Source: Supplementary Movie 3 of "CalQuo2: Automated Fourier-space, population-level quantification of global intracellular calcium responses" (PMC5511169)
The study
The authors develop software that classifies whole-cell calcium signals in large populations of single cells, and test it on Jurkat T cells (a human T-cell line, engineered to express the 1G4 T-cell receptor and CD8) placed on glass carrying different T-cell receptor ligands or none.

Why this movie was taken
It is one of five example recordings, one per surface. Here the coverslip carries OKT3, an anti-CD3 antibody; the others carry UCHT1, 9V:MHC, 4D:MHC or no antigen. Cells are loaded with Fluo-4 AM, a dye that brightens when it binds calcium (shown in grey). Single panel, spinning-disk confocal, 10x objective, 37 °C. Cells are pipetted onto the coverslip after recording starts. Ionomycin, which raises calcium in cells as a control, is added for the last 100 of 1000 acquired frames (from about 738 s). Acquired at 0.82 s per frame; this file holds fewer frames (298), so follow the printed clock, 0 to 811.80 s. Scale bar 100 µm.

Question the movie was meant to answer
Does calcium change in individual T cells after they land on this surface, when, and with what pattern over time?

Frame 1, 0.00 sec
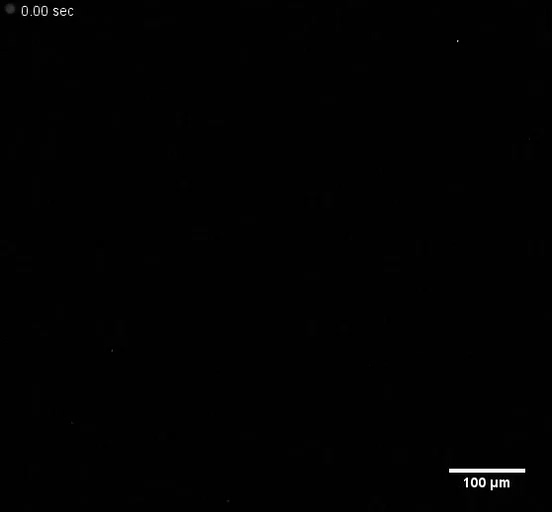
The T cells to be tested have not yet arrived: the glass carries its OKT3 antibody, but almost nothing is there to bind it. The system to come is a population of Jurkat T cells, each about 10 µm across, whose T-cell receptors signal through associated CD3 chains. OKT3 grips CD3 directly, so it should engage receptors whatever their peptide specificity.

In T cells generally, receptor engagement lets Lck phosphorylate the CD3 and zeta tails. ZAP-70 docks there and, through LAT, activates PLCγ1, which makes IP3. IP3 releases calcium from the endoplasmic reticulum, and the emptied store makes STIM1 open Orai1 channels in the plasma membrane, sustaining the rise. Pumps return calcium to baseline, so a cell may give a spike, a plateau or oscillations. Fluo-4 reports that cytosolic calcium, and the experiment asks which pattern each cell produces, and how soon after landing.

At time zero the only cell-sized Fluo-4 signal is one dim, round object in a corner of the field, beside the clock. It is probably a stray cell that was there before pipetting, so it should not be counted as a new arrival. The few other bright points are much smaller than a Jurkat cell and are probably debris or camera noise. There is therefore no calcium baseline yet for the cells about to be delivered.

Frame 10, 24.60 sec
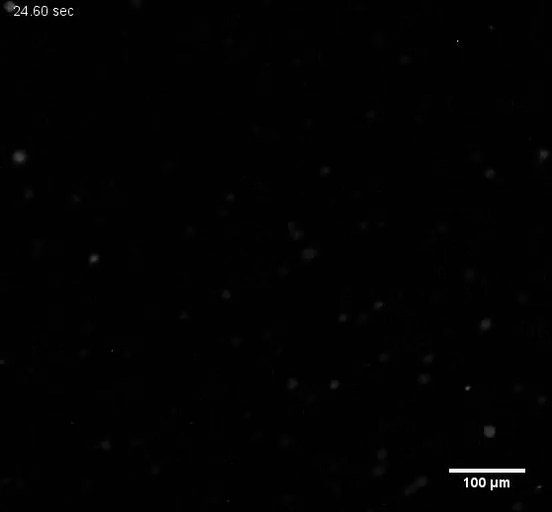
The Jurkat cells have now been delivered and are settling onto the OKT3 glass, so CD3 binding can begin. The first delivered cell enters at about 19 s. At 21 s some are drawn into streaks, probably because the pipetting flow carries them during an exposure, and by 24.6 s dozens of separate, roughly cell-sized spots are present. The blurred, faint cells are probably still sinking above the focal plane, while the sharper ones are near the glass.

This sudden gain in Fluo-4 signal therefore mainly reports arrival, not a calcium response. Most cells remain very dim as recorded, as expected of resting calcium. A few are brighter, and one near the scale bar holds its place from 21 to 24.6 s while brightening. Early calcium release could do that, but so could settling into focus; uneven dye loading or damage could explain other bright cells. Only following individual cells once they stop moving will separate these.

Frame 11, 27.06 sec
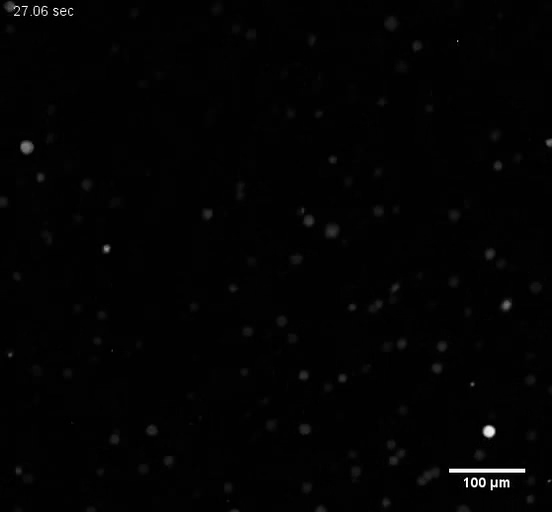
The first convincing calcium rise appears in the stationary cell near the scale bar. Its Fluo-4 signal jumps from moderate to the brightest in the field within 2.5 s, while its position and well-defined outline barely change, so settling into focus now explains little of it. If CD3 engagement is the trigger, IP3-driven release from the endoplasmic reticulum is probably underway, with Orai1 entry perhaps joining. Having held its place since about 21 s, the cell may have responded within roughly 6 s of contact. Membrane damage could also let calcium in, and only the later time course would help distinguish it.

Most other cells are still being carried, many apparently in the same direction by up to a few cell diameters, so residual flow is likely and firm OKT3 contact is not yet general. Their modest gain in brightness and sharpness fits settling. A cell at the opposite side of the field also brightens strongly, but it has shifted by about a cell diameter, leaving focus as a possible contributor.

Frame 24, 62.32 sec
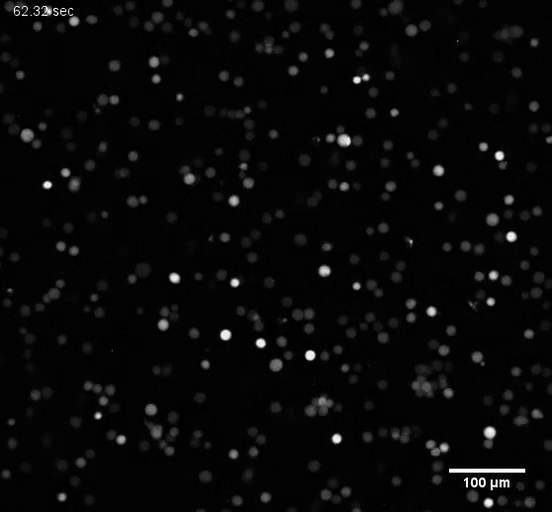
The T cells are now responding one by one, as expected if each cell's OKT3 contact starts its own calcium rise. Cells keep arriving until a few hundred fill the field, and from about 44 s many hold their positions, so focus and arrival matter less. One settled cell in the central group is dim at 44 and 52 s, then bright by 57 s; at least three more nearby brighten in place between 57 and 62 s. Another climbs gradually from 44 to 57 s. Different landing times and signalling lags probably explain the asynchrony, since immobile cells show no obvious wave through neighbours.

The first responder, near the scale bar, stays bright for 35 s, which suggests sustained Orai1 entry, though damage remains possible. By contrast, a cell near the field edge is bright at 34–44 s, then fades where it sits, suggesting a transient that pumps have cleared. The early bright cell on the opposite side settles without rising further, so its earlier brightening may have been focus. Most cells remain dim.

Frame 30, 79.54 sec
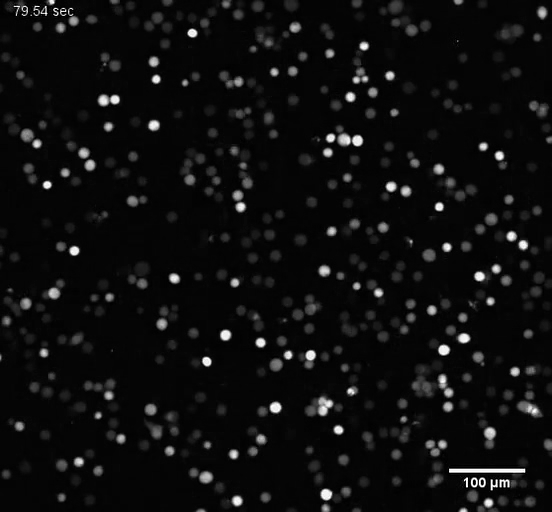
The OKT3 response is now spreading through the population, still as separate single-cell events. In a settled cell above the dim cluster, Fluo-4 stays low until 70.5 s, jumps by 73.8 s and remains high. So abrupt a rise after a quiet wait suggests that proximal CD3 signalling builds to a threshold, then triggers rapid store release, probably followed by Orai1 entry. Cells are still arriving, so not every new bright cell is a response.

Contact with a responder does not dictate timing: two cells in the lower central cluster rise together by 73.8 s while others touching them stay dim, and the other cluster remains mostly quiet.

The patterns after onset are also diverging. One cell beside that quiet cluster peaks at about 65–68 s, then partly declines, whereas several central responders stay bright. The first responder has also faded partway, consistent with a peak settling toward a lower plateau as pumps balance entry, though dye leakage from a damaged cell could look similar.

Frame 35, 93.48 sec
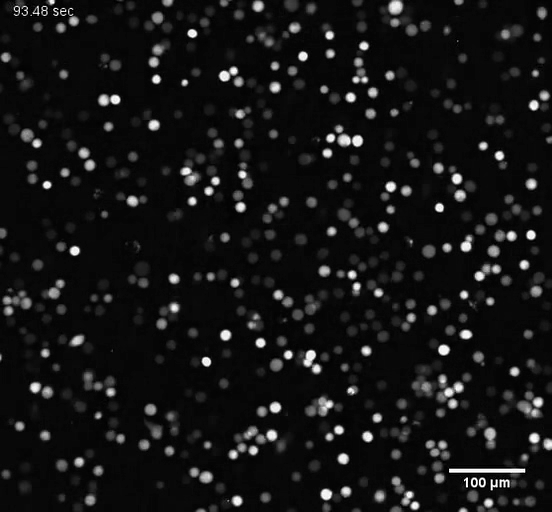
Calcium recruitment continues at a brisk pace: the number of bright T cells nearly doubles in these 14 s, from about 100 to about 180, and many earlier responders stay high. Onsets in cells already resting on the glass run at roughly the same rate as in the previous interval, about three per second, so the faster climb in bright cells owes something to new arrivals. One settled cell left of the scale bar is dim at 79.5 s, intermediate at 82.8 s and bright from 85.3 s onward. Its neighbour climbs more slowly, brightening mainly between 85 and 91 s. This fits store release that starts once each cell's CD3 signalling is strong enough, with a speed that varies between cells. Holding the new level probably needs Orai1 entry, though 8 s is too short to prove it.

A loose group in the upper-left centre, mostly dim before, now has several bright members, while the compact dim cluster to the right remains mostly low. Bright cells beside that cluster partly reflect new landings. One fresh arrival appears faint and blurred at 82.8 s, then settles and becomes bright by 87.7 s, so focusing and a prompt response cannot be separated there. Continuing delivery thus keeps onsets staggered.

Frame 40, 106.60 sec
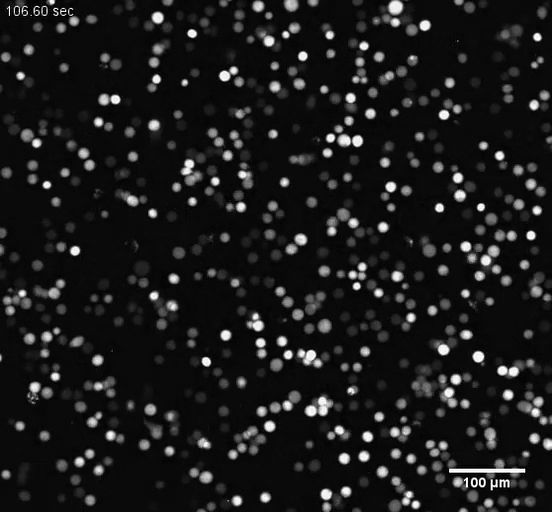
The population response continues as new single-cell onsets, while some earlier responders begin to come down. A settled cell above the scale bar stays at moderate Fluo-4 until about 101 s, brightens by 103 s and is among the brightest by 106.6 s, without moving. Farther up, a dim cell climbs mainly between 98 and 103 s. Both support a delay followed by a rapid calcium rise, probably store release with Orai1 entry following.

Other cells partly fade where they sit, including several in the upper right half, as expected if pumps and weakening release pull calcium below its initial peak. Many others remain bright, so the population now mixes onset, high plateau and decline. The compact cluster stays dim among active cells, perhaps because its stacked cells touch less OKT3.

Delivery also continues: blurred cells drift into the lower centre around 93–95 s, and a new cell beside the small cluster there is already bright by 98 s. Counts of bright cells therefore still overstate new responses.

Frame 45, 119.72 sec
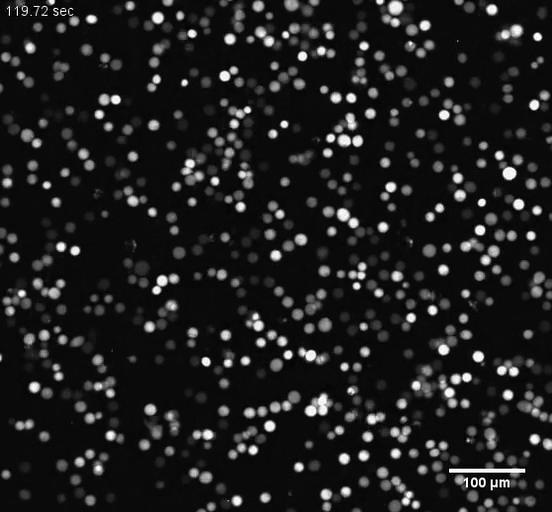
The cells remain out of step: new calcium rises begin while earlier ones subside. The clearest onset is in an unusually large, settled cell just right of centre. Its Fluo-4 is moderate at 106.6 s, climbs steeply by 109 s, is bright by 112 s and stays so for the next 8 s without moving. This again fits rapid store release after a delay, with the hold probably drawing on Orai1 entry. The compact cluster, quiet until now, also joins in: one cell on its edge turns bright between about 115 and 120 s while the cells touching it stay dim. Crowding therefore had delayed or hidden its response, not prevented it. Elsewhere, a cell in the upper centre dims in place, as do several near the right edge, consistent with pumps outpacing a weakening influx.

Arrivals still confuse the count. A very large, bright cell or tight doublet comes in blurred on the right at about 112 s, sharpens by 115 s, and drifts some 40 µm, several cell diameters, without dimming. High calcium without firm attachment could mean brief CD3 contact is enough, or that it arrived damaged or heavily dye-loaded.

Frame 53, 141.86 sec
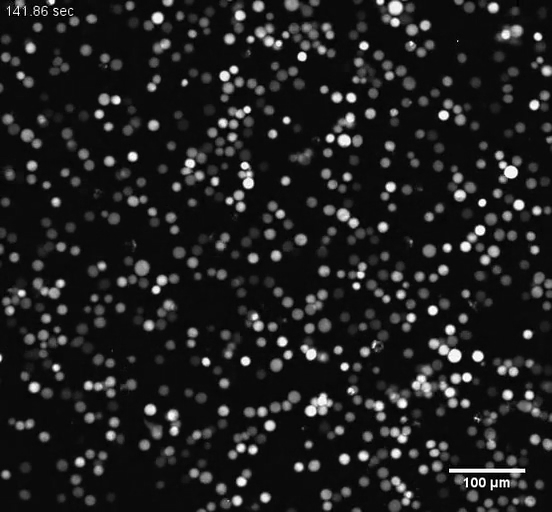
The population reaches its peak and begins to turn: the number of bright cells is highest near 131 s, and by 142 s many early responders are coming down to intermediate levels while fresh onsets continue. The clearest onset is in a large, settled cell left of centre, which is very dim at 119.7 s, more than four times brighter by 123 s and still well raised at 141.9 s, though already falling. Its outline stays put, so store release is a better explanation than focusing, and a rise lasting near 20 s probably draws on Orai1 entry. A cell in the upper-left central group brightens later, by about 139 s.

The compact cluster is now responding late, cell by cell: its first bright member is joined by others, so about three are bright by 142 s. Reduced or delayed contact with the OKT3 glass could explain the lag, but stacked cells also settle late.

Meanwhile, a neighbouring pair on the left, one of the bright cells in the upper centre and a large bright cell just above centre all dim in place without going dark. That suggests pumps and reduced influx settling calcium to a lower plateau, although bleaching or dye loss could contribute.

Delivery has not ended. Clumps drift into the lower right, a very bright large cell arrives there by about 140 s, and a grainy, hollow-looking one is probably dying.

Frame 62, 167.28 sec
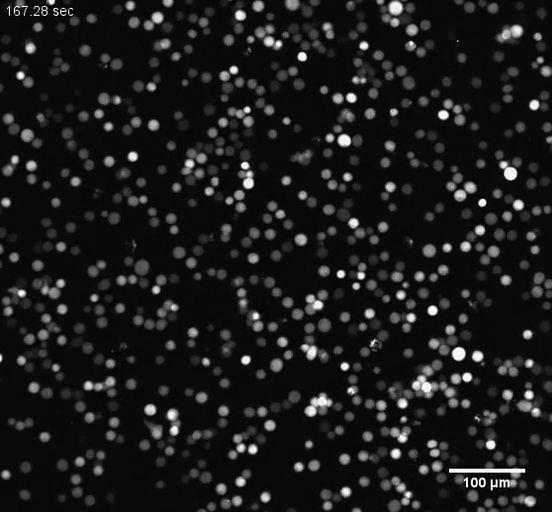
The population keeps drifting toward lower calcium, but cells still switch on individually, and some now switch on for a second time. A settled cell in the right-centre had already fired at about 123–131 s and sunk to a moderate level by 140 s; it holds there until about 150 s, is bright again by 158 s and stays bright to 167 s. Its late brightening is therefore a repeat release, not a long first delay, and suggests that CD3 signalling persisted while its stores refilled. Another cell below it, within a small group, brightens at about 150–153 s.

The compact cluster runs against the trend: three of its cells remain bright and one brightens further by 166 s while the population falls, as expected if their response simply started later.

The sharpest fall is in a large cell just right of centre, which declines from about 139 s and is among the darker cells by 158 s, still in place with its outline intact. Rapid influx shutdown with pump clearance probably explains this better than gradual bleaching, though dye loss remains possible. Unlike cells easing to an intermediate plateau, it gave a discrete transient. Several upper-centre cells also fade, while some very bright cells persist, perhaps with sustained Orai1 entry or damage.

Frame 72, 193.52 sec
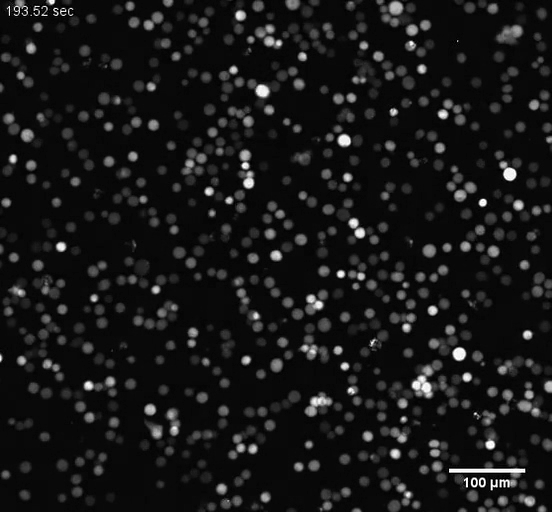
Most T cells are now leaving their initial calcium peak, so declines clearly outnumber new onsets. Many bright cells in the upper centre, left and right sink in place to intermediate Fluo-4, as expected if pumps exceed a reduced Orai1 influx. Bleaching probably adds little, since some of the brightest large cells hold, though saturation could hide a modest loss.

The large cell left of centre that switched on near 123 s is almost dark again by about 181 s. Its earlier hold was therefore a transient lasting roughly 50 s, not a sustained plateau.

Onsets still occur. A settled cell right of centre, beside an already bright one, jumps between 175 and 181 s and stays high; another near the centre climbs over roughly 181–193 s. Such late, cell-by-cell starts keep the response asynchronous.

A large, very bright arrival appears by 186 s and drifts several diameters without dimming, so its signal cannot be timed from firm OKT3 contact; preloading or damage could explain it.

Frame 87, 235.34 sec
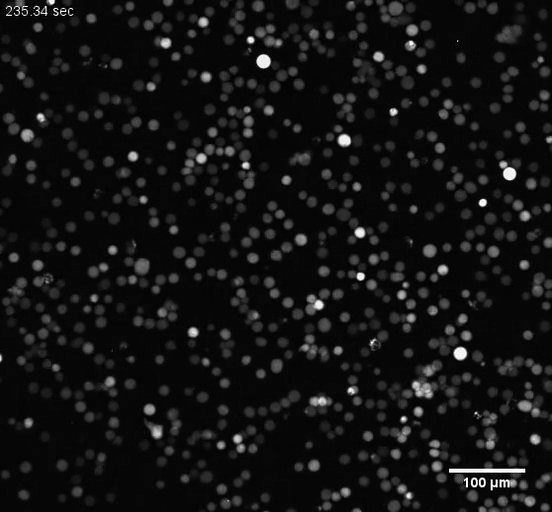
Most T cells are now past their first calcium peak, and the population is settling toward low or intermediate levels. Bright cells across the upper and central field dim steadily in place, as expected when pumps outpace falling store release and Orai1 entry. Some saturated cells hold, so uniform bleaching is not the main cause.

The large cell left of centre that had gone almost dark by 181 s stays dim until about 230 s, then clearly brightens by 235 s without moving. Its earlier transient was therefore not its only response. Continued CD3 signalling probably triggered release again once the stores had partly refilled, although two rises do not yet establish regular oscillation.

It is not alone. The cell right of centre that switched on at about 180 s sags clearly by 200–205 s, then recovers to its full brightness by about 213 s and holds it. Other rises are also still starting: one cell above and left of centre brightens between 221 and 230 s and already eases by 235 s. The large, very bright arrival largely stops drifting by about 222 s yet never dims, so damage or heavy dye loading remains plausible.

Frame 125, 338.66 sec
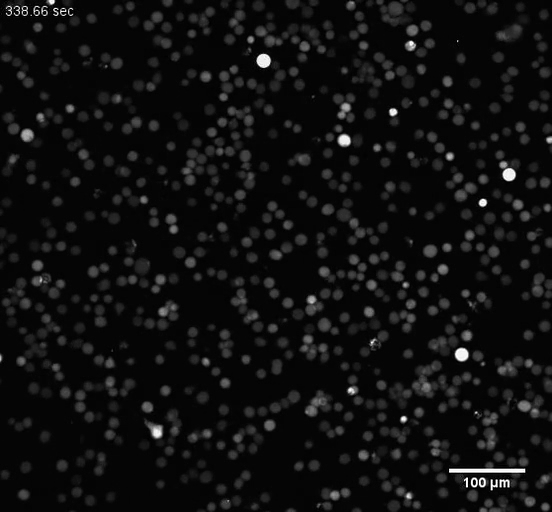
The T cells have largely finished their first calcium response: most now sit at low, fairly uniform Fluo-4, as expected when store release has waned and pumps hold cytosolic calcium near baseline. A residual Orai1-fed plateau is possible but can't be read by eye. The fall is quickest early. Several bright cells in the centre hold to about 251 s, then are dim or intermediate by 271 s, while one lower left of centre fades more slowly, to about 303 s.

The large cell left of centre ends its second rise between about 251 and 288 s and then stays dim, so it made two transients without a visible third. Scattered cells still fire briefly: one near the lower right edge is bright at 271 s and fades over the next 30–50 s, and another above it is raised at 303 s but not at 322 s. This fits weak, intermittent release, although movement or late landing may contribute.

A few round cells stay saturated throughout, so they probably can't clear calcium or carry excess dye; uniform bleaching still doesn't explain the decline.

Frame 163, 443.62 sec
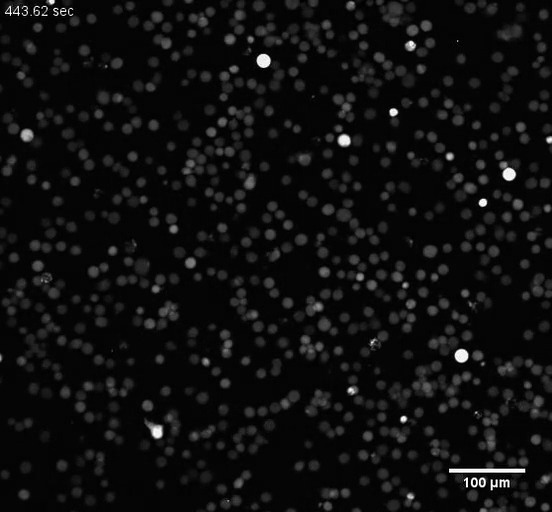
The population is now in a low-calcium phase: most T cells stay dim and steady for about 100 s, with short-lived rises in scattered cells. Several of these are repeats. The cell beside the small cluster near the right edge, which fired at about 275 s, fires again: unremarkable at 355 s, bright by 375 s, fading at 391 s and near its neighbours' level by 407 s. The large cell left of centre that had already made two transients makes a weak third, raised around 385 s and gone by about 420 s. Its amplitude has dropped steeply with each round, as expected if store refilling or upstream signalling is running down. Another cell in the lower-central group climbs to a peak near 380 s and falls by about 426 s.

These look like single release events followed by pump clearance, without a sustained Orai1 plateau. OKT3 remains on the glass, so the reduced signalling probably reflects feedback within the cells, including receptor down-regulation or calcium-dependent Orai1 inactivation. Slower recovery continues too: an oval cell near the right edge fades mainly between 375 and 440 s.

The saturated round cells persist, several much wider than typical cells. Swelling from injury is possible, but their retained Fluo-4 argues against gross membrane rupture.

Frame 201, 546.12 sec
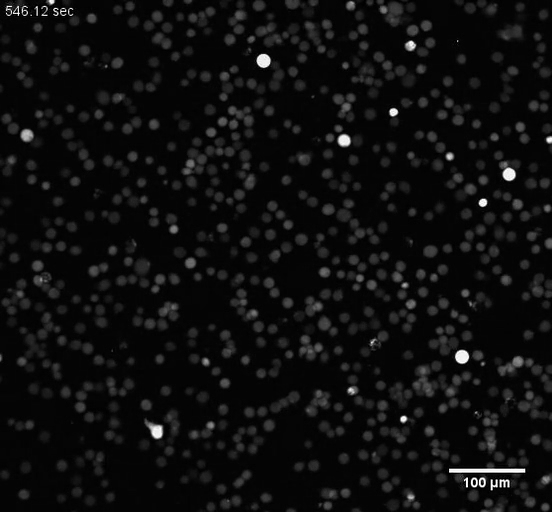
The T cells stay in the low-calcium phase for another 100 s, still attached and mostly dim, with occasional brief rises in single cells, many of them cells that have fired before. A settled cell above and left of the large saturated cell in the lower right fired at about 366 s and does so again, brighter at 459 s and near its neighbours' level by 478 s. That fits a small store release cleared by pumps, with little sustained Orai1 entry. The large cell left of centre gives a fourth, still weak rise around 484 s, some 100 s after its third, so it is cycling slowly at reduced amplitude.

The cell beside the small cluster near the right edge, which fired at about 275 and 375 s, stays unremarkable until about 530 s and brightens by 546 s. The release machinery is therefore damped rather than lost, with stores that still refill between events.

A few moderately bright cells, including an oval one in the upper centre-left, fade slowly in place, through late calcium recovery or gradual dye loss and bleaching. The saturated cells remain unchanged. The coming ionomycin should test whether the dim cells still hold responsive dye.

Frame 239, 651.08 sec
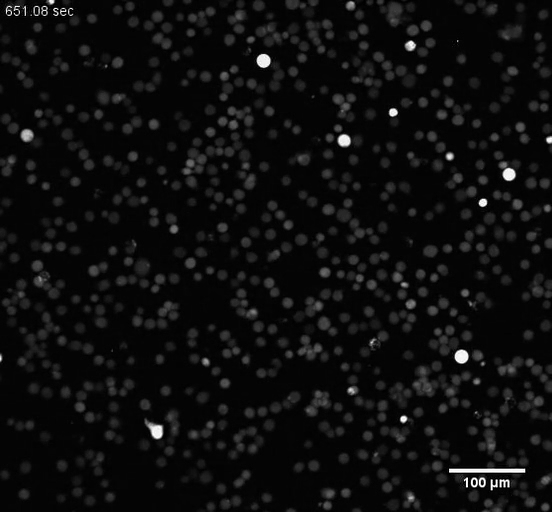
The T cells remain in the low-calcium phase, and single cells continue to fire brief, separate transients. The cell beside the small cluster near the right edge, raised at 546 s, is already lower by 562 s and near its neighbours' level by 583 s. A second cell, about five cell diameters below it, brightens by 562 s, stays raised at 583 s and fades by about 616 s; it is the oval cell that had finished recovering by about 440 s. A third, above and left of the large saturated cell, peaks at about 571 s and is fading by 583 s. It had fired at about 366 and 459 s, so its spacing is roughly 100 s: a slow repeat rather than a one-off.

Each rise lasts no more than about a minute and returns to a dim level, consistent with a small IP3-driven release cleared by pumps, with Orai1 entry too weak to hold a plateau. Cells between the first two stay dim, so their order is more likely chance than a spreading signal. In the companion no-antigen recording, single cells give similar brief spikes at this stage, and more often, so these late events need not report OKT3 engagement.

A small cell below and right of the saturated cell, already settled throughout, is brighter by 651 s. The saturated cells are unchanged, so they show no sign of recovery.

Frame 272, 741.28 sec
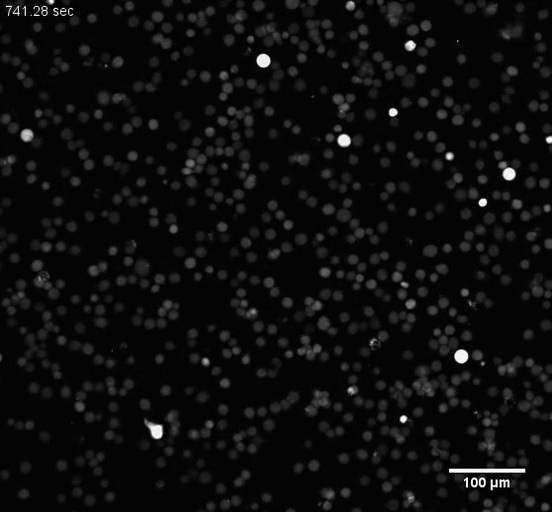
The T cells stay in the low-calcium phase for another 90 s, and the ionomycin control has not visibly acted by 741 s. Nearly all attached cells remain dim, with no shared rise. Addition was due at about 738 s, so the ionophore has probably not yet mixed down to the cells or carried enough calcium across their membranes. This frame therefore serves as the late baseline for the control.

The small cell below and right of the saturated lower-right cell is still raised at about 667 s, then back near its neighbours' level by 681 s. That is another brief calcium transient, probably a small store release cleared by pumps, though a change in focus remains possible. I see few other clear events, so OKT3 signalling looks strongly damped. The saturated cells still do not recover.

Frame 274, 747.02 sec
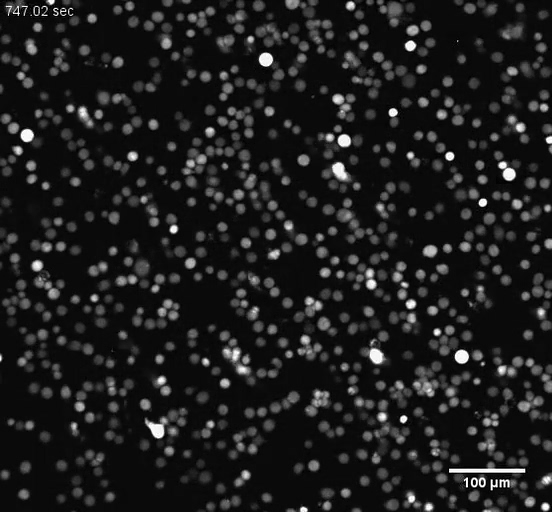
Ionomycin is now raising calcium in nearly the whole population at once, bypassing the T-cell receptor. It carries calcium across membranes and empties the stores, which probably also opens Orai1. Nearly all settled cells are brighter at 747 s than at 741 s without moving, unlike the staggered OKT3 responses. The rise is uneven: most cells reach intermediate Fluo-4, while a few become very bright, perhaps through differences in dye load or ionophore uptake. A grainy, probably dying cell right of centre barely brightens, so a change in illumination alone is an unlikely cause.

At 743.7 s even unrelated cells dim together, most likely an optical disturbance from the addition rather than a calcium fall. Flow also brings in new bright cells and clumps, including one beside the grainy cell, so these are not responses in place.

The dim cells therefore still held responsive dye, which supports a true low-calcium phase. Cells already saturated cannot show a further rise.

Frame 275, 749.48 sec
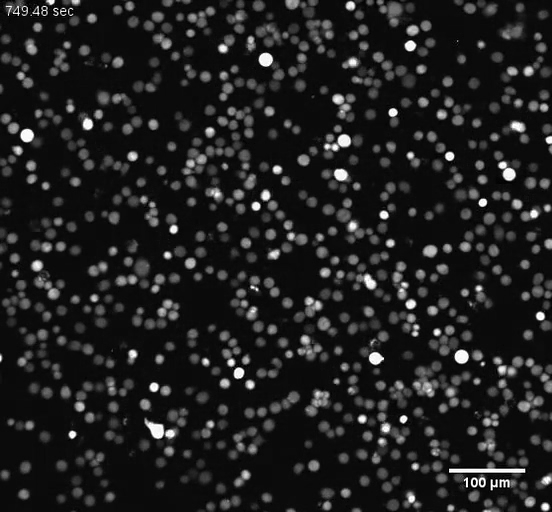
The attached T cells are holding the calcium level that ionomycin gave them: most settled cells stay at about the same intermediate Fluo-4 from 747 to 749.5 s, so the shared rise has slowed sharply or paused after its fast start. Calcium entry is probably being roughly matched by pumps and mitochondrial uptake, although ionophore may still be mixing in and could drive a second increase. Such a short interval cannot establish a plateau.

The obvious new bright cells are mostly arrivals. Blurred patches and clumps present at 747 s, including those in the lower centre and upper left, give way to sharp, round, very bright cells at or near the same places, while other bright cells appear where none rested before. The addition probably swept loose cells into view, and these are now settling. Being suspended in the added solution may have exposed them to more ionomycin, but dye load or damage could also make them bright. They should be left out of any count of in-place responses.

